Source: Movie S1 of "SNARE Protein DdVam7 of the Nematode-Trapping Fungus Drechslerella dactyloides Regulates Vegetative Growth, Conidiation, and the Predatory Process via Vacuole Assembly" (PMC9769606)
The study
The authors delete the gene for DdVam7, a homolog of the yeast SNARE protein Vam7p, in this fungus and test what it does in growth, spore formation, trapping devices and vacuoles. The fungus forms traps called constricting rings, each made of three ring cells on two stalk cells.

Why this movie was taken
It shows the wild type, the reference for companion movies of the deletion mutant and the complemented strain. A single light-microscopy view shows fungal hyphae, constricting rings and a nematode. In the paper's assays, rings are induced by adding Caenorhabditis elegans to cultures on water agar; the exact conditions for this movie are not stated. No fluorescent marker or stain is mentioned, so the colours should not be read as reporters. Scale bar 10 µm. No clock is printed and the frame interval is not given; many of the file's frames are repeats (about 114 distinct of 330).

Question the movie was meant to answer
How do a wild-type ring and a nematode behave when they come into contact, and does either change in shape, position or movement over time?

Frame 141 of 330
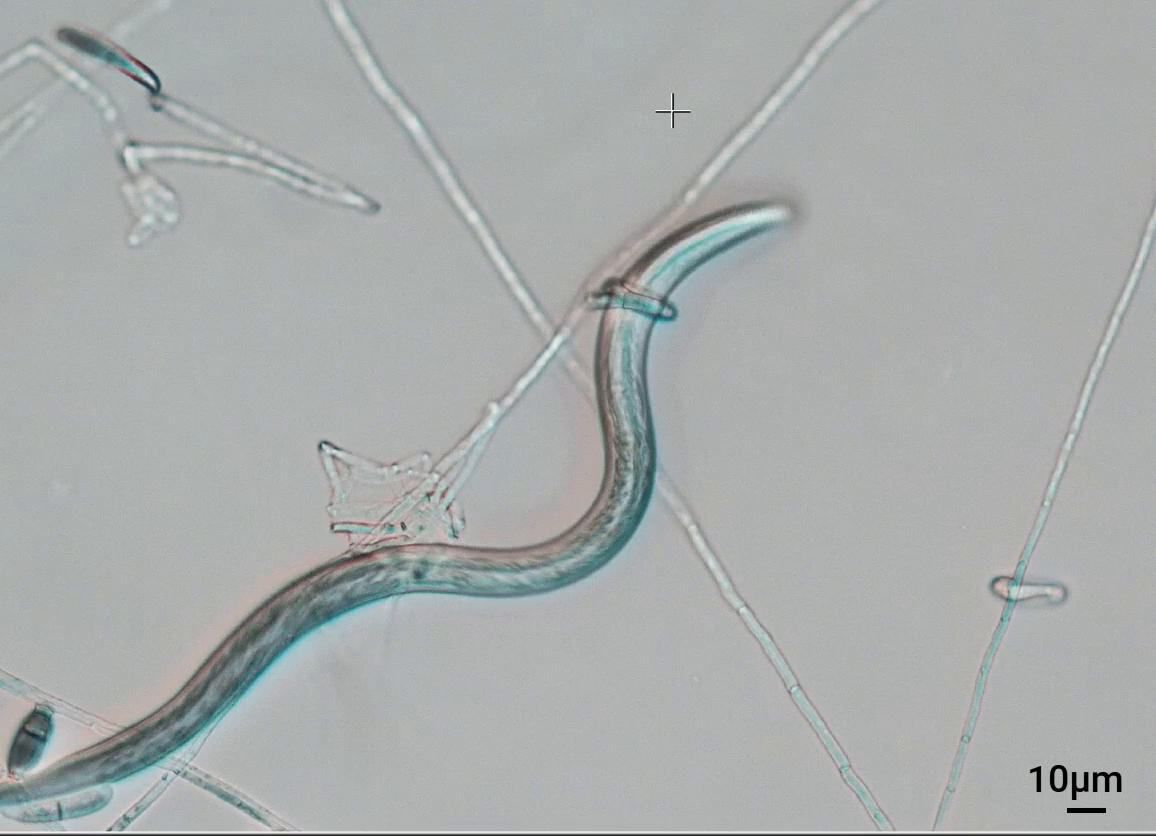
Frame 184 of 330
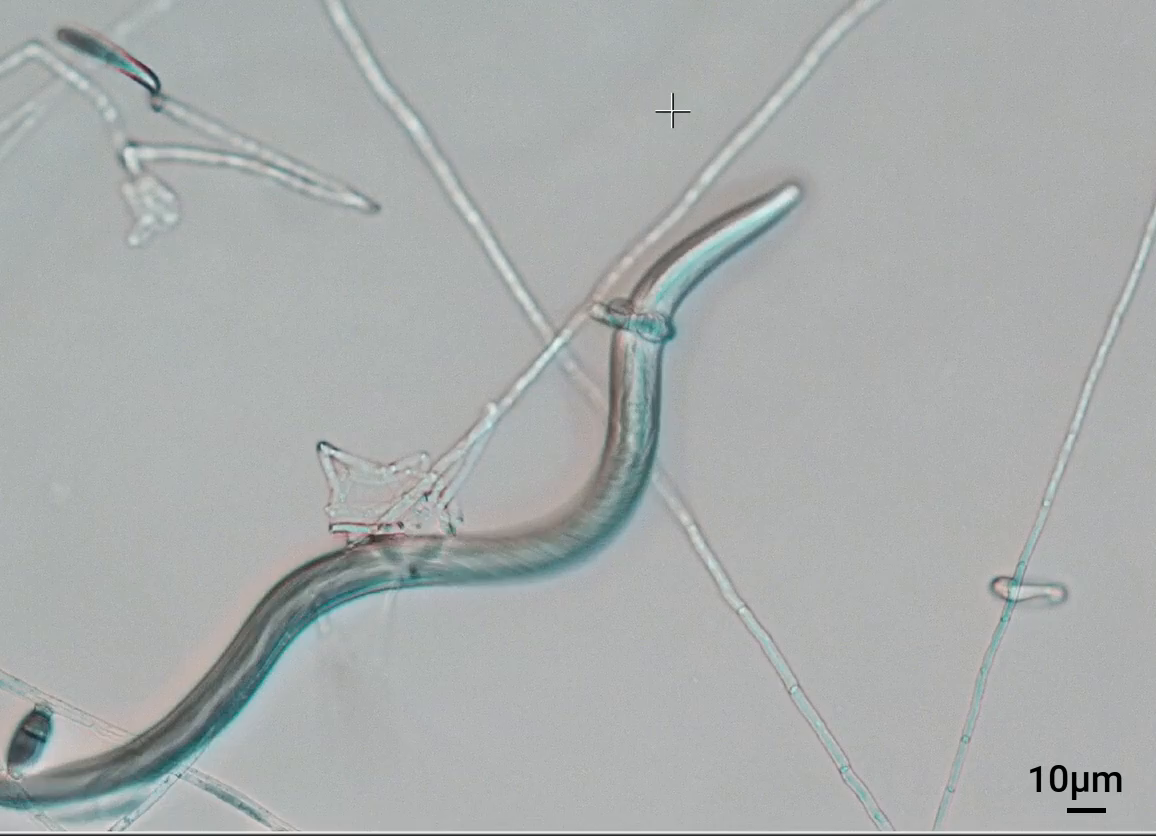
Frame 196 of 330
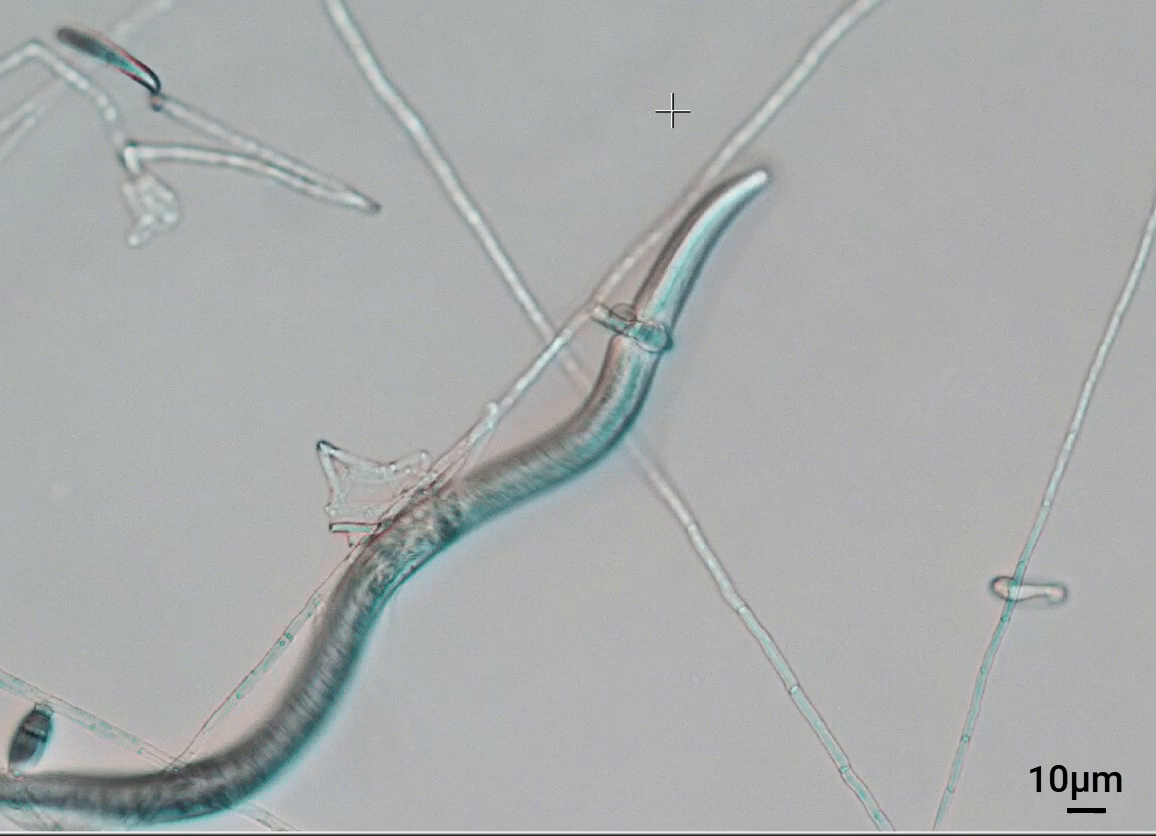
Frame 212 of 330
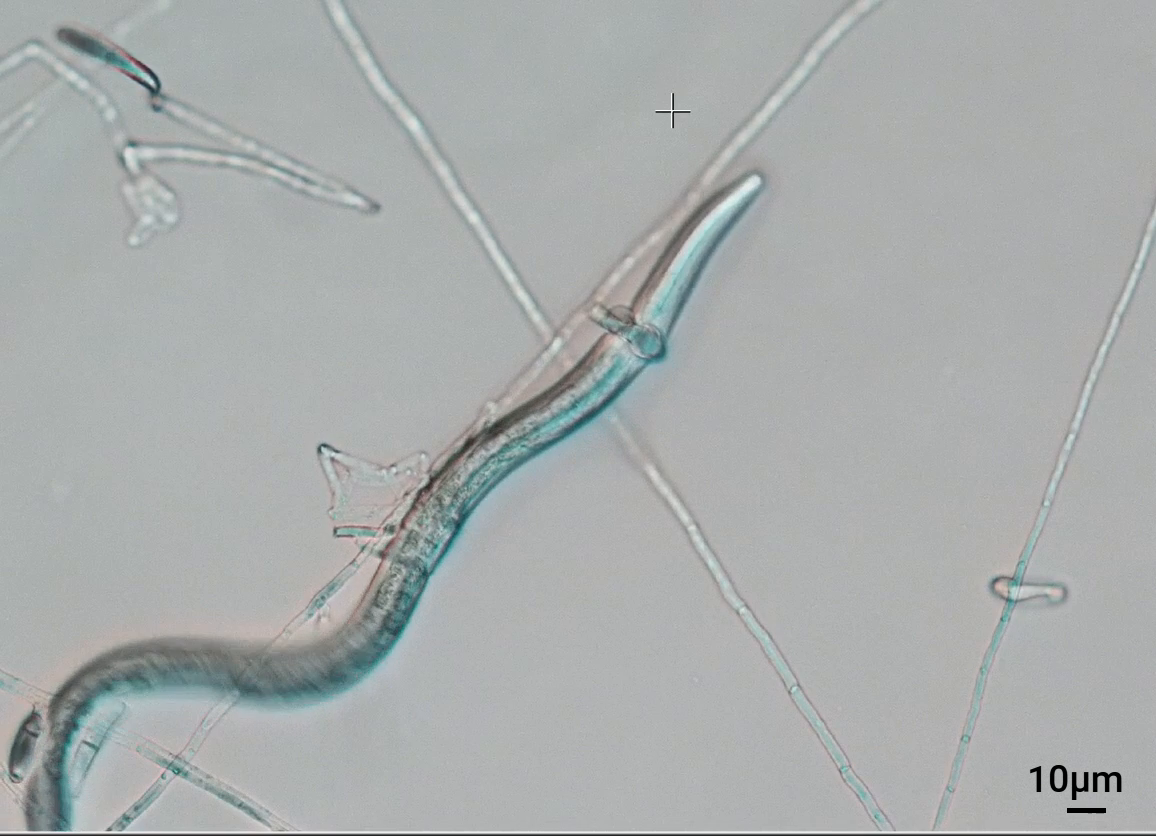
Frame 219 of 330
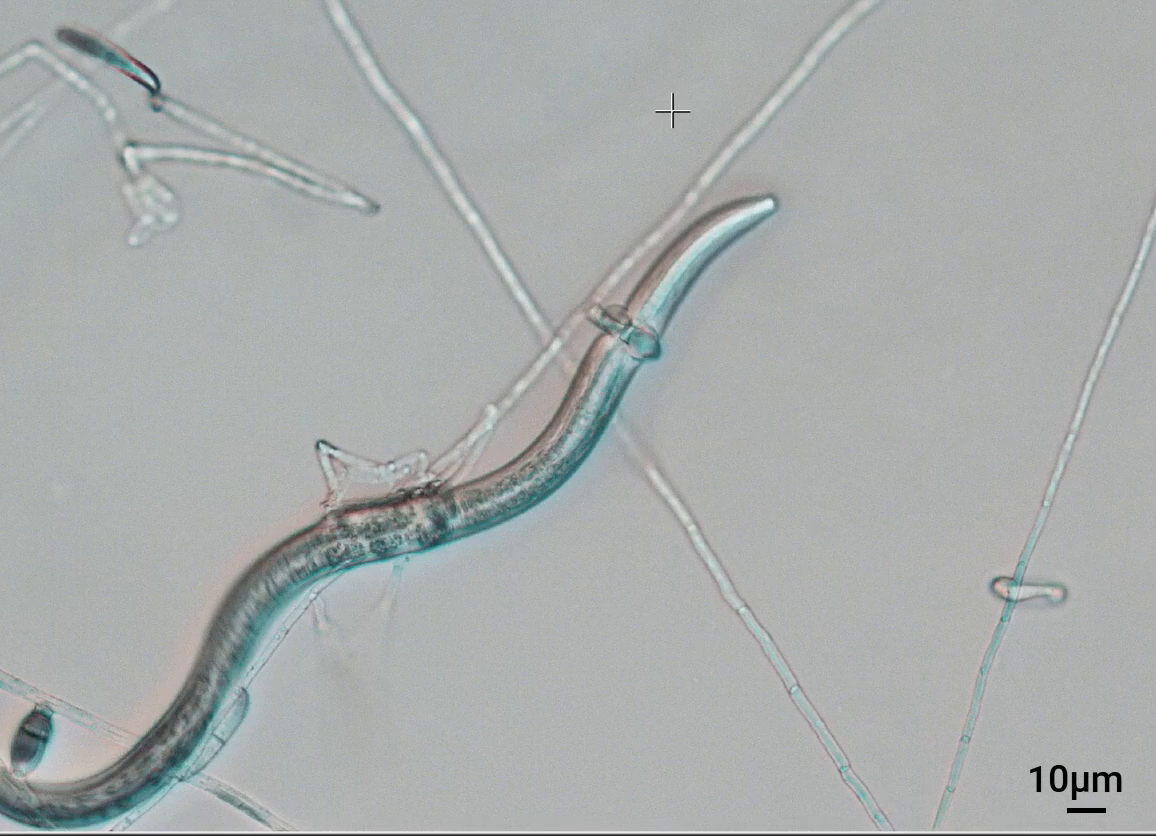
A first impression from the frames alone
Ring cells appear to inflate one after another. The outer cell bulges about frames 171-174 and keeps thickening, while a second cell beside the stalk rounds up only near frame 181. Constricting rings are usually described as closing nearly at once, within about 0.1-1 s. A resolvable lag would suggest that each cell has its own trigger threshold or that a signal passes between cells. Real time is unknown and many frames are repeats, so the lag may still fit inside the known closing time.

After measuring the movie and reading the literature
One trap cell swells; the delay is unproven
In one recorded capture, one cell of a fungal noose swells over several picture updates around a worm, but the apparent late swelling of its neighbour comes as the whole noose shifts and changes focus, so a delay between cells is not shown.

The key tests come first. A lag between cells needs a clock, a visible start for each cell, and repeats. The movie has no clock, the second cell's inner face is hidden, and 0 of 4 other movies show an order. When I measured the second cell, it did not widen. Sequential inflation is therefore not shown.

A constricting ring has three cells that swell inward and grip a nematode. Here one wild-type ring closes on one worm. Real updates come about every 2.5 file frames. The front cell is 16.5-18 px wide in mid-cell up to frame 172, then 21.8, 23.2, 25.2 and 27.8 px in the next four updates, levelling near 28 px: about 4.5 to 7.1 um. The background is steady and the swollen form lasts. That half of the observation is right, for one cell of one ring. Near its septum the same cell grows later and less.

The other ring end is a dark, defocused cap until 179 and a grey outlined body from 181. The spacing of its dark lines is about 10-13 px before and 7-12 px after. What changes is position and contrast: its upper line drops from y=287 to 302 between 177 and 181 while the stalk shifts and comes into focus and the worm swings. At frames 101-109, before any inflation, this end was already a clear loop, and it turned back into a cap by 113-122. So view angle alters it strongly.

Three results go the other way. The cap stays in place to 177 while the front cell has gained about 5 px. By eye the grey body grows from about 13 to 17 px between 181 and 184. It is also larger than the earlier loop and permanent. That cell probably did swell; when is unknown. I give a true lag about 20%, and the cause of any lag is untested.

In S2 swelling is also gradual but cell borders are unreadable. In S4 and S5 every cell is swollen in the first changed image. The mutant in S3 lets the worm through without obvious swelling.

If the file ran at 30 frames/s, 171-181 would be about 0.33 s, within the 0.1-1 s published by the same group. The paper's figures show end states and, in Fig. 4D, vacuoles forming cell by cell after swelling. Neither reports swelling order. The confirmed part is the known inflation.

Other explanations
1. Real lag of three or four updates between cells (about 20%). For: cap unmoved to 177; by-eye growth 181-184. Against: no measured widening of that body, simultaneous shift and refocus, inner face hidden, 0 of 4 other movies show an order. Even if real it would not tell separate thresholds from a passing signal, or from the worm pressing one side first.
2. Second cell's change is only rotation (about 5%). For: loop/cap switch at 101-122 and flat line separation. Against: large, lasting body over many worm postures.
3. Repeats or splicing: rejected; regular updates and steady background.
4. Front cell widening is rotation only: unlikely; gain continues over five updates and lasts.

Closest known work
Nearest opened: PMC10651832 (passages around search words): same species and group, inflation in 0.1-1 s, partly inflated cells after hot salt water, and DdSnc1-mutant rings with 'one or more partially inflated ring cells'. Same: rapid inflation, and cells of one ring can differ in final state. Left as new: only that one cell's swelling is caught over several images in a worm-triggered ring; no lag is established.
PMC9769606 (source, opened): swelling and cell-by-cell vacuoles in Fig. 4D, a later event.
PMC3924618 (passages): D. stenobrocha, closing within 0.1 s, signalling on contact; no order.
PMC10607529 (passages): calcium-uptake knockdown lowers the share of inflated traps; no order.
PMC4875469 (review): tried, not in the open collection. Older light microscopy could not be searched, so absence of a report is weak evidence.

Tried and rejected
Needed tests. (1) Width of both cells per update: run; came out for the front cell and against widening of the second. (2) Rotation control before inflation: run; orientation does change that end. (3) Same order in other captures: run; 0 of 4. (4) Real time stamps for S1: cannot be run; no clock, and Fig. 4D gives only a rough rate for S4. (5) Many face-on worm-triggered rings: cannot be run, n=1. (6) Third cell and inner faces: cannot be seen.
Also rejected: stage drift; repeats as cause. Changed from the first version: the second-body line test was added and lowers the lag's probability; S3 was viewed; Figs 1-3 were opened; novelty lowered, because what is confirmed is the published inflation. Six searches found no account of order.

